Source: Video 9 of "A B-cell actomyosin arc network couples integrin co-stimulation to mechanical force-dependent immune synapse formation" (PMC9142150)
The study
The authors use super-resolution imaging of mouse primary B cells, placed on antigen-coated glass or on lipid bilayers, to ask how the actin cytoskeleton behaves at the synapse (the contact face) when the integrin LFA-1 is also engaged by its ligand ICAM-1.

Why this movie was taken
It follows the antigen itself over time in one living primary mouse spleen B cell. The cell sits on a planar lipid bilayer carrying mobile, fluorescently labelled anti-IgM antibody, which binds the B-cell receptor and stands in for antigen, plus unlabelled ICAM-1. White is anti-IgM (the label in the frame); no actin, myosin or cell-edge channel is displayed. No drug treatment is mentioned. Single panel, TIRF-SIM, so only the zone close to the bilayer is imaged. One image every 5 s for 345 s; the printed clock is min:s and runs from 00:00 to 05:45. How long the cell had been on the bilayer at 00:00, and the anti-IgM density used, are not stated for this movie. Scale bar 5 µm.

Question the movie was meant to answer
Do the anti-IgM clusters under the cell change position over time, and if so in what direction, how fast, and does this depend on where in the contact they are?

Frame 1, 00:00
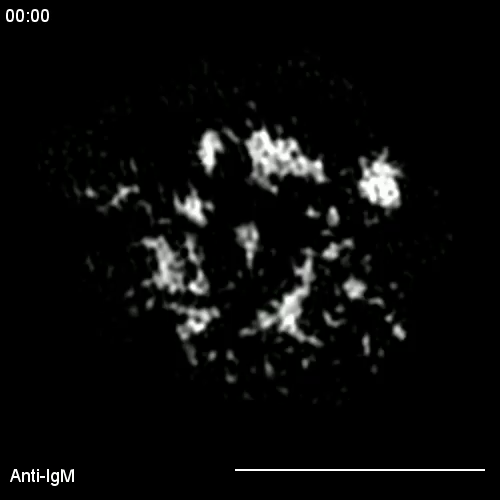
A B cell tests a surface for antigen by pressing its membrane against it. Here the bilayer supplies mobile anti-IgM, which crosslinks B-cell receptors into signalling microclusters, and ICAM-1, which engages the integrin LFA-1 and holds the contact together. Anti-IgM can diffuse in the bilayer, so when receptors bind and gather it they concentrate it, and each bright patch probably marks a receptor-antigen cluster. In mature synapses described in other work, antigen collects in a central cluster surrounded by an integrin-rich ring, and in T cells inward actin flow and myosin-driven actin arcs carry receptor clusters there (PMC5560663). Whether antigen under this B cell travels inward, and how fast in each zone, is what the movie tests.

At 00:00 the cell has already gathered antigen but has not centralized it. Several irregular, micrometre-scale aggregates, the largest about 1.5 µm long, form a broken ring around a sparsely occupied middle that holds one small cluster. Their lobed, perforated outlines suggest that smaller clusters have merged. Small clusters lie among and outside them. Fainter specks extend over roughly 8 µm, but they may be reconstruction noise and their limit need not be the cell edge, which is unlabelled. The synapse therefore looks partly assembled; one frame cannot show movement.

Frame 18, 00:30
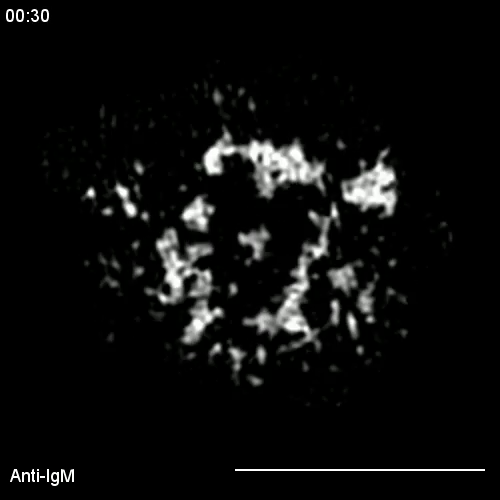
The B cell is beginning to gather its antigen inward and join neighbouring clusters. The large aggregate on the right flank and a smaller cluster below it shift toward the middle by roughly 0.2-0.3 µm in 30 s, while clusters on the upper and left sides creep inward by about 0.1-0.2 µm. Because opposite flanks converge, drift of the whole cell cannot explain this; inward actin flow, perhaps helped by myosin contraction, probably drags the receptor-antigen clusters. The lower aggregate barely moves, so transport is uneven, and speed already differs between zones: antigen within about 1.2 µm of the centre advances at roughly 2 nm/s on average, antigen 2-3 µm out at roughly 8-10 nm/s. The fastest is a small, isolated cluster at the lower-right margin, which waits until about 00:10 and then runs inward about 0.7 µm by 00:30 (roughly 35 nm/s).

Clusters also join sideways. Small clusters on the right link with the lower aggregate into a continuous strand, largely between 00:20 and 00:30, and a thin bridge connects the two upper aggregates by 00:30. Such links could form by cluster collision or by alignment along unseen actin bundles. The central cluster changes shape but stays put, and the middle remains sparse.

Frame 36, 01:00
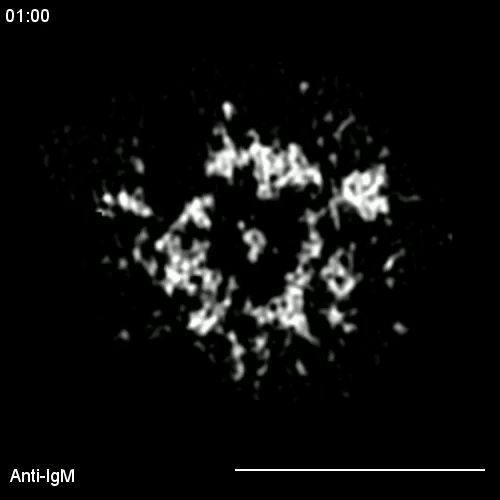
The B cell keeps drawing antigen inward, and the difference between zones persists: average inward speed rises from about 2 nm/s near the centre to about 8 nm/s at 2-3 µm from it. Near the probable margin above the upper aggregates, a small cluster emerges along a radial streak around 00:45 and then travels inward about 0.3 µm in 10 s, if it is one cluster throughout. The outermost left-flank clusters advance about 0.3 µm over the full 30 s, while the right-hand strand and left aggregates move roughly 0.1-0.2 µm and the central cluster stays put. Fast retrograde actin flow at the edge, giving way to slower contractile actin inside, would explain this gradient; larger aggregates could also simply meet more drag.

Arriving antigen is also consolidated. Outside the right strand, the fast lower-right cluster catches up with its inner neighbours, and they coalesce into one perforated aggregate by about 00:50; on the left, clusters become bridged. The large right aggregate mainly compacts, its outer side drawing in while its inner side holds. The ring is tightening, but its middle remains sparse.

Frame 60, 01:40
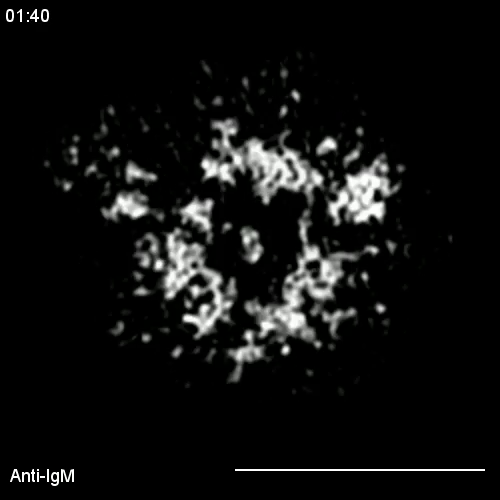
The B cell is now feeding outlying antigen into the ring, and the ring itself hardly tightens. The perforated aggregate outside the right strand moves inward about 0.4 µm in 40 s (roughly 10 nm/s), touches the strand by 01:10 and is fused with it by about 01:20. Near the upper margin, the small cluster tracked earlier links to the upper-left aggregate by 01:05, and its outer tip then draws in. Below the ring, two separate strands become one cluster.

The inner aggregates move about 0.1 µm or less and the central cluster stays put, which strengthens the zonal difference. Size-dependent drag cannot be excluded, because the large right-flank aggregate also barely moves despite its outer position. Contractile actin probably slows as it converges, so arriving clusters catch up with those ahead.

Small clusters also become more prominent at the upper and left margins, probably freshly bound antigen. The middle remains sparse, so centralization is incomplete.

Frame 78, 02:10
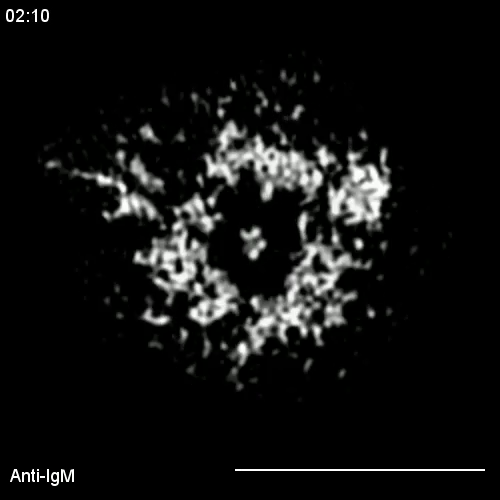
The B cell is now joining its antigen clusters into a more continuous ring, with little net movement of the ring's inner border. On the left flank, the outer loop is absorbed into the neighbouring aggregate by about 01:45. Below, the outlying cluster links up to the ring by about 02:00, and on the lower right, small clusters knit into the same network. Near the upper right, a compact cluster moves inward roughly 0.2 µm and meets the upper aggregate. Outer antigen is therefore still catching up with slower antigen inside, as the zonal gradient predicts.

At the upper-left margin, scattered clusters align by 02:10 into a radial strand about 1.5-2 µm long, leading into an aggregate. Antigen may be gathering along a radial actin bundle or membrane ridge there, but actin is unseen.

The large right aggregate and the central cluster stay put, and the middle remains nearly empty. Fine perforations change every 5 s, so some may be reconstruction noise rather than real rearrangement.

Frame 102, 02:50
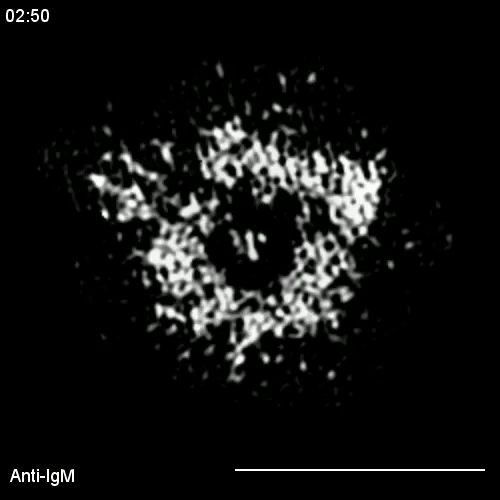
The B cell now hauls in the antigen it had lined up at its upper-left margin, the clearest fast transport so far. The radial strand's outer end draws toward the ring in steps, about 0.9 µm in 40 s (roughly 20 nm/s), while the aggregate at its inner end hardly moves, so the strand shortens into a compact patch. Retrograde flow of peripheral actin probably carries these receptor-antigen clusters inward. Retraction of a membrane ridge, or partial loss of antigen from the outer end, could contribute.

The ring, by contrast, mainly closes its gaps. The large right-flank aggregate draws in its outer side by about 0.2 µm and joins the upper aggregate by 02:50, and the lower-left and bottom aggregates link up. Slow contraction could draw these neighbours together as the ring's circumference shrinks. The central cluster looks fragmented but stays in place, and its changing shape may be partly reconstruction noise. The middle remains sparse.

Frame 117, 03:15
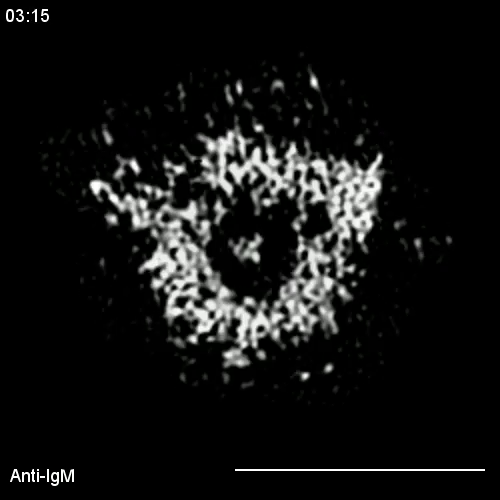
The B cell now joins its last large outlying antigen patch to the ring, making the ring nearly continuous, and the ring starts to close on its upper side. The inner part of the upper-left patch moves inward by roughly 0.2-0.3 µm and links to the left aggregate from about 03:00, whereas its outer tip advances only about 0.1 µm. Fast transport there has therefore paused at the tip, and the patch is drawn out again into a radial strand. Antigen may be pulled from its inner end, or held at the tip by a peripheral structure such as a membrane ridge; actin is unseen.

Below the ring, a radial tail draws in by about 0.3 µm, mostly before 03:00, then stalls, so delivery again looks stepwise. The lower-left clusters fill in, and the right-flank aggregate connects to the lower-right one.

The inner border under the upper and upper-left aggregates advances by about 0.2 µm (roughly 5-10 nm/s), while the lower border holds and the central cluster hardly moves. Slow contraction may thus be one-sided here. The middle has shrunk but is still sparse, so inward transport has so far built a ring, not a central cluster.

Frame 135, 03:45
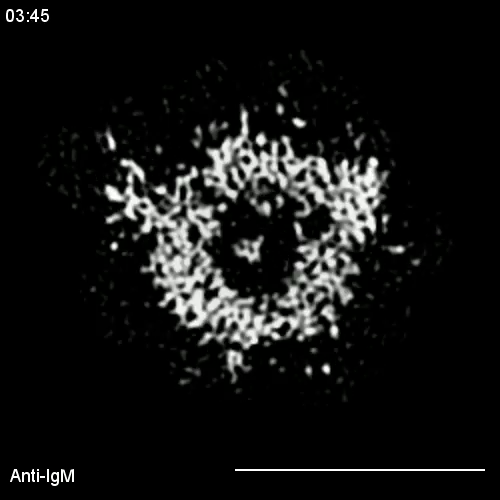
The B cell is still delivering small antigen clusters from its margin, and one can now be followed almost alone. It starts far outside the ring near the upper right margin and travels toward the ring about 0.8 µm in 30 s (roughly 25-30 nm/s, in uneven steps), stopping just short of it by 03:45. Another, beyond the right flank, moves inward about 0.4 µm, mostly before 03:35. The tip of the upper-left patch, held back earlier, now draws in by about 0.3 µm, so that pause was temporary.

Inside, antigen keeps advancing from the upper side: the inner border there moves in by another 0.15-0.2 µm (about 5-6 nm/s) and small clusters appear just ahead of it, while the left border gains about 0.1 µm and the right and lower borders do not advance. The central cluster has crept about 0.1 µm away from the advancing side since 02:50. The ring's outer side draws in slightly at the lower left. Fast peripheral retrograde flow feeding a slower contractile zone fits this, though small clusters may also meet less drag. Delivery is uneven: the radial tail below the ring remains stalled.

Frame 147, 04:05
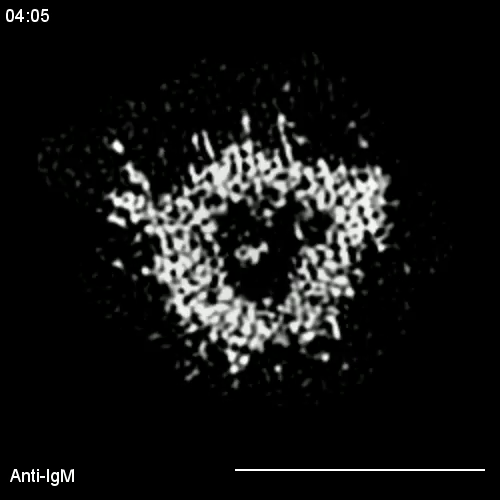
The B cell now lines up antigen in thin radial streaks along its upper margin, as it did earlier at the upper left. Near the upper right, small clusters give way to a streak that reaches the ring by about 04:00 and is roughly 0.9 µm long by 04:05. Its outer tip holds nearly still, so the streak forms without whole-body inward travel. Two shorter streaks appear farther left. Radial actin bundles or membrane ridges could guide antigen this way, but neither is labelled.

Elsewhere delivery continues unevenly. The isolated upper-left tip cluster and a small cluster below the ring each move inward about 0.2 µm (about 10 nm/s), and the cluster beyond the right flank probably reaches the ring. The stalled lower tail shortens and meets the ring, while antigen fills in between the left and upper aggregates.

At the ring's inner side, the left border gains about 0.15 µm and faint antigen spreads ahead of the upper border, so the middle keeps closing from these two sides. The right and lower borders hold, and the central cluster barely shifts.

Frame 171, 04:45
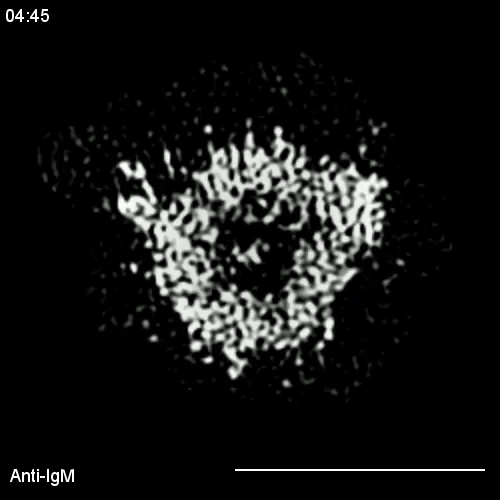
The B cell keeps pushing antigen into the ring's sparse middle from the upper side. A loop of antigen forms inside the upper aggregate by about 04:25 and brightens, and the inner border there gains roughly 0.15 µm, with 0.2 µm more at its upper right as the gap there fills. Traces within this part of the ring slope inward at about 5 nm/s, so slow actomyosin contraction probably carries clusters in as outer antigen keeps arriving, although some of the loop could gather in place from dim antigen already there. The advance is local: the left and right borders barely shift, the lower border moves only slightly, and the central cluster hardly moves.

At the margin, delivery remains faster and stepwise. The upper-left tip cluster moves inward about 0.4 µm, mostly before 04:25, and merges with its neighbour, while the patch below it compacts. The upper-right radial streak shortens into a compact cluster near the ring, its tip drawing in by about 0.3 µm, so radial alignment again precedes inward collapse. The tail below the ring remains stalled.

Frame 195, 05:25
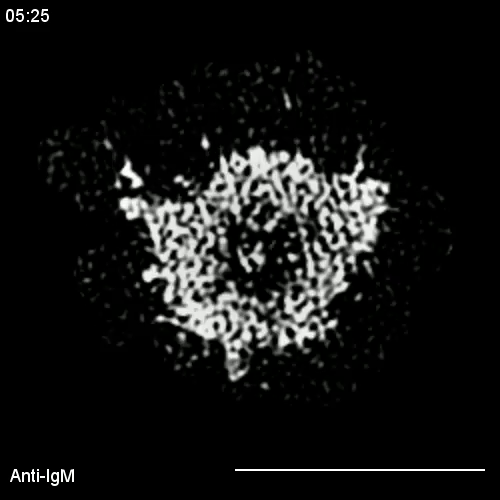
The B cell now collapses the radial antigen streaks along its upper margin into the ring. The outer tips draw in by about 0.3-0.4 µm, mostly by 04:55 (roughly 30-40 nm/s), leaving a compact border, as expected if fast peripheral actin flow delivers antigen to slower contractile actin. A cluster farther left travels inward about 0.4 µm over the full 40 s, and the lower-left border also tightens. Supply continues, with a new radial streak at the upper right by 05:15. Other sites stay held: the lower tail is stalled, and the upper-left tip separates again from the patch below it.

The middle closes further. The loop inside the upper aggregate loses its shape by about 05:05, but the border itself does not fall back: it gains another 0.2-0.3 µm on the upper side and about 0.15 µm on the left, and antigen close to the centre there increases steadily. The lower border holds, so closure stays one-sided. Small clusters also become more evident in the middle from 05:10, perhaps arriving antigen or local gathering, though fine specks this late may partly be reconstruction noise. The central cluster moves less than 0.1 µm, and centralization remains incomplete.

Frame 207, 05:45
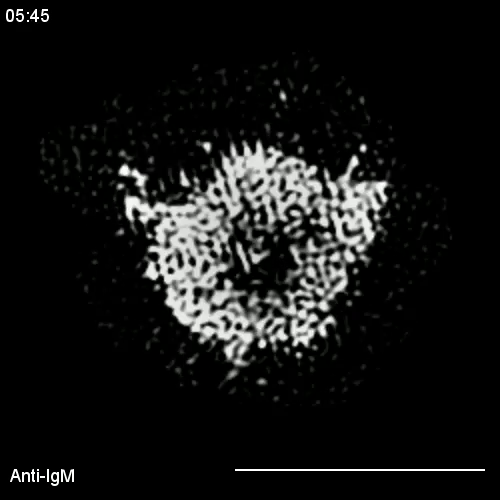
The B cell ends the movie still closing antigen in on the middle. At the upper right the inner border gains about 0.3 µm as antigen there builds up step by step, the left and upper-left sides fill more, and on the right, clusters that lay just inside the border join it by 05:30. The lower border holds and the central cluster stays put. Slow contractile actin probably moves this antigen, but some could gather in place.

Outside, the lower-left spike draws in about 0.4 µm by 05:35, smoothing that border. The long-stalled lower tail breaks up: its bulk moves toward the ring while a faint remnant stays behind, so its hold may be loosening. The upper-left tip remains held. Short radial streaks reappear along the upper margin, although their even spacing may partly reflect reconstruction. With few bright clusters left outside, average inward movement there falls to about 2 nm/s.

Over the whole movie, inward speed averaged about 1-3 nm/s in the centre and ring and about 6-7 nm/s outside, with single outer runs of 20-40 nm/s. The upper inner border nevertheless advanced about 1 µm, mostly after 02:50. That fits fast peripheral actin flow feeding slow contraction, but with actin and myosin unseen, the mechanism remains inferred, and centralization is incomplete.

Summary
B-cell receptors bind mobile anti-IgM and gather it into clusters, which this cell moves inward and joins. Actin flow at the margin and slower actomyosin contraction inside probably drive this, while LFA-1 bound to ICAM-1 presumably holds the contact together; none of these was imaged. In B cells on antigen-presenting cells, peripheral antigen clusters move inward at about the speed of the actin around them, and this depends on Arp2/3 (PMC6591008). At 00:00 separate aggregates formed a broken ring around a sparse middle. By 00:30 opposite flanks were converging. By about 01:20 an outlying aggregate had fused with the ring, and from 02:10 to 02:50 a radial strand at the upper-left margin shortened by about 0.9 µm. The ring was nearly continuous by 03:15. Small clusters kept arriving in steps, including one that travelled about 0.8 µm between 03:15 and 03:45. Radial streaks formed around 04:05 and had largely collapsed into the ring by 04:55. The sparse middle shrank throughout, from nearly 6 µm² to 3 µm² at 02:50 and under 1 µm² at 05:45. After 02:50 it closed mainly from the upper and left sides. The central cluster shifted only about 0.3 µm, away from the advancing upper side, and centralization was incomplete.

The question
Answered for this cell. Anti-IgM clusters move predominantly inward: opposite flanks converge from 00:00 to 00:30, which whole-cell drift cannot explain. Average inward speed rises with distance from the centre: about 1.4 nm/s within 1.2 µm, 2.7 nm/s in the ring (1.2-2.2 µm) and 6-7 nm/s outside it. The difference is present from the first 30 s and fades only in the last 20 s. Single outer clusters run faster, at 20-40 nm/s, best seen at 00:10-00:30, 02:10-02:50 and 03:15-03:45. The inner zone is slow, not still: the upper inner border advances about 1 µm, mostly after 02:50 at about 5 nm/s. Crowding also matters. At 2.4-3 µm, antigen in dense patches moves at about 4 nm/s and sparse antigen at about 7 nm/s, but sparse antigen still moves faster the farther out it lies (about 3 nm/s at 1.2-1.8 µm), so position has an effect of its own. Merging blurs identities inside the ring, late frames carry more reconstruction noise, and one cell without an edge or actin marker leaves zone boundaries and mechanism unresolved.

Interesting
1. Antigen aligns in radial streaks before collapsing inward (02:10-02:50, 04:05-04:55). Radial actin bundles or membrane ridges may guide it. The sequence is fairly certain, the cause is not. Test: image F-actin and membrane alongside anti-IgM, then inhibit formins or Arp2/3.

2. Some outer sites resist transport: the tail below the ring stalls for much of the movie and breaks up only near 05:45, and the upper-left tip pauses repeatedly. Adhesions or retraction fibres might hold them. Stalling is clear; anchoring is a guess. Test: image LFA-1 and talin, and omit ICAM-1 or block LFA-1.

3. The cell seems to pass from capture to inward packing. Displayed anti-IgM signal doubles by about 04:25 and then levels off, while signal keeps rising within 1.2 µm of the centre and falls just outside the ring. Closure is lopsided: the lower border holds after about 02:50 while the upper one advances. Redistribution is fairly certain; the plateau is less so, because brightness in a reconstructed image may not scale with amount and bleaching could hide new binding. The faint specks' unchanging outline of about 8 µm is probably a processing mask, so contact area cannot be judged. Test: add a membrane marker, quantify raw TIRF intensity, and image myosin 2A to see whether contraction is stronger on the advancing side.

